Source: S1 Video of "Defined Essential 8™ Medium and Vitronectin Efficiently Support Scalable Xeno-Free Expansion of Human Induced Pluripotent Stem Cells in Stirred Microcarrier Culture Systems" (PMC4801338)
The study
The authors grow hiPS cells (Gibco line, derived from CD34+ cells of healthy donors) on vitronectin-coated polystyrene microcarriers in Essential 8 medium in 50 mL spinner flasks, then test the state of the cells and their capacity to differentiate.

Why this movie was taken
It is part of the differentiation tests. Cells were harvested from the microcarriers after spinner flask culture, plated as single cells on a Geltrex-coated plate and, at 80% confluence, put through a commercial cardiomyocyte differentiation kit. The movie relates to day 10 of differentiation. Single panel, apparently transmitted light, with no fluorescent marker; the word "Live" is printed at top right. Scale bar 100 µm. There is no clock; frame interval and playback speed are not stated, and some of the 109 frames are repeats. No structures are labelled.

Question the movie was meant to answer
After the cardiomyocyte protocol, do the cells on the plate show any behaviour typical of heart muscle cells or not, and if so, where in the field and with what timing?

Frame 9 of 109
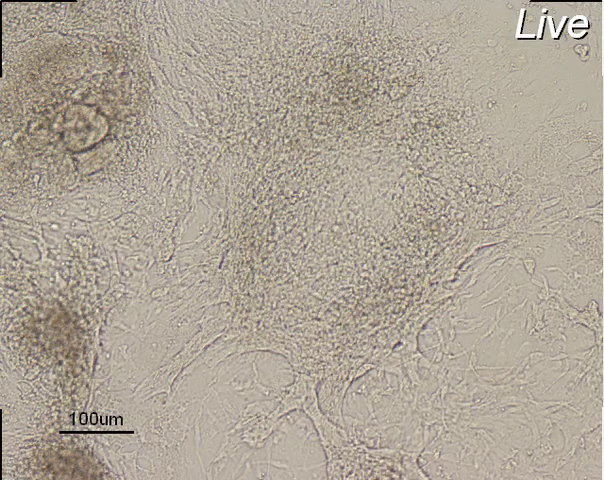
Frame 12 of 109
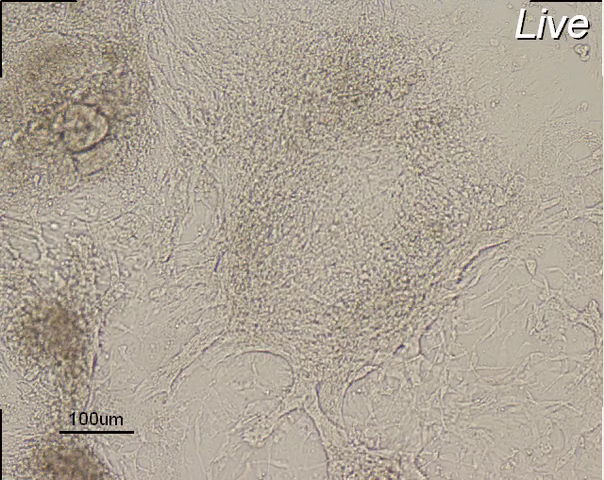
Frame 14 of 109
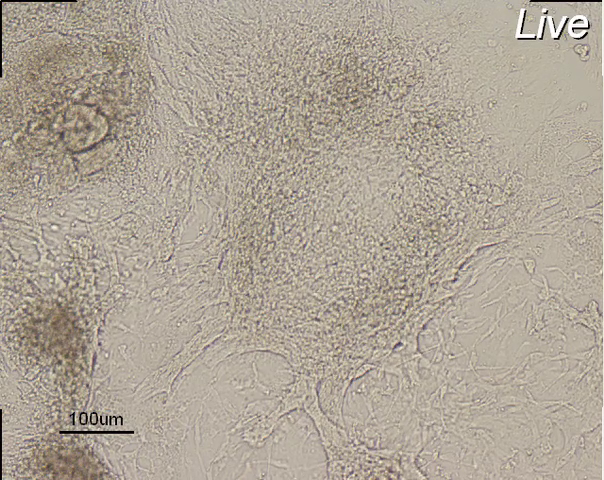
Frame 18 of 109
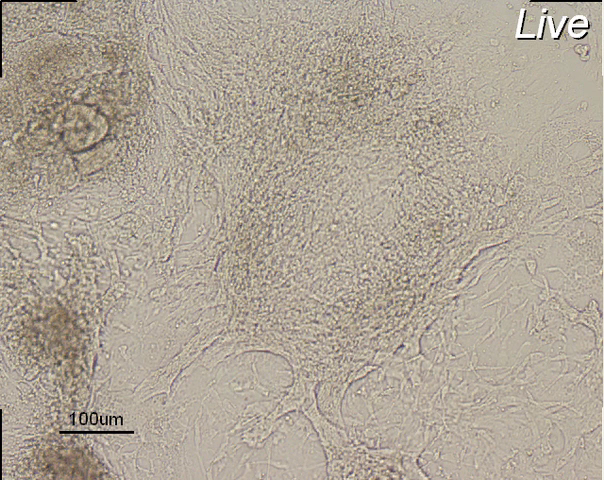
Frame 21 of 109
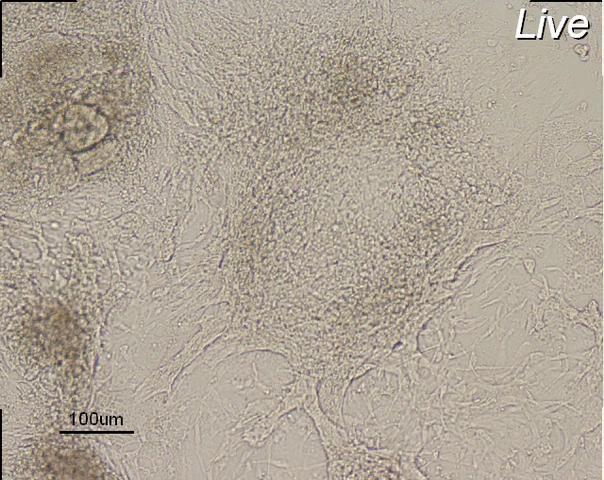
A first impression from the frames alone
A second beating tissue twitches about twice per plaque beat. Seen: the mound's surroundings draw 3-5 µm toward a darkening core at plaque onset and often again as the plaque relaxes (best sampled in frames 9-21 and 82-95). Its plaque-facing side moves away from the plaque, so it is not passively dragged. Inference: two contractile groups joined by a weak or slowly recovering path, giving something like 2:1 conduction block, or two independent pacemakers with a near 2:1 ratio. The background mentions no second rhythm. The ratio is only moderately secure, because each mound twitch spans one to three frames and repeats hide some.

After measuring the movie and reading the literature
Neighbouring heart-cell patch often twitches twice per beat
In one dish of stem-cell-derived heart muscle, a small dark mound contracts on its own, twice in most gaps between beats of the larger sheet beside it, and both fall silent in the same pauses, so they are probably linked, though how is untested.

The movie shows a day-10 cardiomyocyte culture with a large central sheet (the plaque) and, at lower left, a small dark mound. The first reader claimed that the mound contracts by itself about twice per plaque beat. The tests that would prove a mechanism, electrical imaging, faster frames and cutting the bridge, cannot be run here.

What is seen is a second, active contraction. Surroundings draw about 3 µm into a core that darkens, and the plaque-facing side moves away from the plaque. Passive drag fails on matched frames: with the plaque nearly equally contracted, the mound is contracted in 10, 83 and 13 but at rest in 27, 67 and 8. At plaque peaks 15, 21, 26, 88 and 96 it is relaxed, so this is not one long twitch notched by the plaque.

The ratio holds in part. A peak-finder gives exactly two mound twitches in 6 of 8 gaps between plaque beats and one in the other two. Stricter or looser settings give 5 of 7 or 5 of 8. Mound periods are about half the plaque's in bursts 1 and 3 (p=0.02 and 0.05), but burst 2 has no clear mound period (p=0.81). Across all bursts mound contraction has two humps per plaque cycle (circular-shift p=0.023). Totals over the movie are 15-16 to 12, not 2:1. Exposures arrive about every 1.5 frames, so the mound is sampled at the limit, and some frames are torn.

One fact changes the interpretation. In 3 of 3 pauses of the plaque the mound is also silent, while camera noise shows a live feed. That argues against independent pacemakers and for some link (about 75%). Near 2:1 activation with block is my preferred form (about 45%); echo or circulating excitation is next (about 20%). Against a mound that drives a blocked plaque, the plaque comes first in bursts 1 and 3, both appear in the same exposure in 2 and 4, and the mound clearly leads in none.

The paper reports only 'spontaneous contracting regions' and cTNT staining; Fig 4, S1 Fig and the tables concern other matters. Its other two movies show single synchronous units, so nothing repeats.

The nearest paper opened, PMC6610482, shows 2:1 block in patterned hiPS-derived cells under fast pacing; PMC4452796 describes bursts with pauses and re-entry in rat monolayers. What remains new is the unpaced combination, in one field of one culture: a new case of a known kind.

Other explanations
1. Re-entry or echo activity between the patches: about 20%. For: abrupt shared starts and stops; plaque first in bursts 1 and 3 and last in bursts 1-3. Against: no path or wavefront can be resolved. Also a linked reading.
2. Independent pacemakers with a near 2:1 ratio: about 12%. Against: no mound twitch in 3 of 3 pauses; phase relation, p=0.023. For: burst 2 irregularity.
3. Undersampling hides another ratio (e.g. 2:3), or other linkage such as mechanical triggering: about 15%. For: exposures at the limit, burst 2 unresolved. Against aliasing: two humps per plaque cycle are not expected from a single-twitch 1:1 waveform under regular sampling.
4. Passive drag, or one long twitch notched by plaque pull: under 5%. For: mound state plotted against plaque displacement is hump-shaped. Against: the matched frames above, and motion away from the plaque.
5. Repeats, tears, focus or drift: under 3%. Against: repeats removed, untorn rows used; the mound with the rounded body moves only about 0.2 px.

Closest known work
Nearest: PMC6610482 (opened). Atrial-like hiPSC-CMs on a narrow-to-wide isthmus; optical mapping shows 2:1 conduction block under fast pacing. Same: hiPSC-CMs, 2:1 between joined regions. Different: imposed pacing, designed shape, electrical readout. Left as new: unpaced, unpatterned tissue, a contraction ratio only, inside shared bursts.
PMC4452796 (opened): rat monolayers with spontaneous re-entry on glass and pauses between bursts of faster beats on PDMS. Different: no two-tissue ratio in the passages read. It cites Bub 1998 on bursting calcium rotors (not opened).
PMC3123623 (opened): two cardiomyocyte networks joined by fibroblasts conduct slowly and lose and regain synchrony; no 2:1 in the passages read.
PMC8886216 (opened): monolayer video contractility; no two-rate regions in the passages read.
PMC8178324 (abstract only): cluster synchronisation.

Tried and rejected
- Predicting mound from plaque position: cubic plus one lag explains 56% of variance, so passive coupling was tested; rejected by matched frames.
- My earlier hand count (7 of 8 gaps) is replaced by the peak-finder's 6 of 8.
- Plain permutation p from a check is replaced by the circular-shift p=0.023.
- Threshold count 16:11 merges plaque beats at 21 and 26; the peak-finder gives 12 plaque beats.
- Bottom-edge tissue as a third rhythm: dropped, rows below about 335 often belong to another exposure.
- A consistent leader at burst onset: not found.

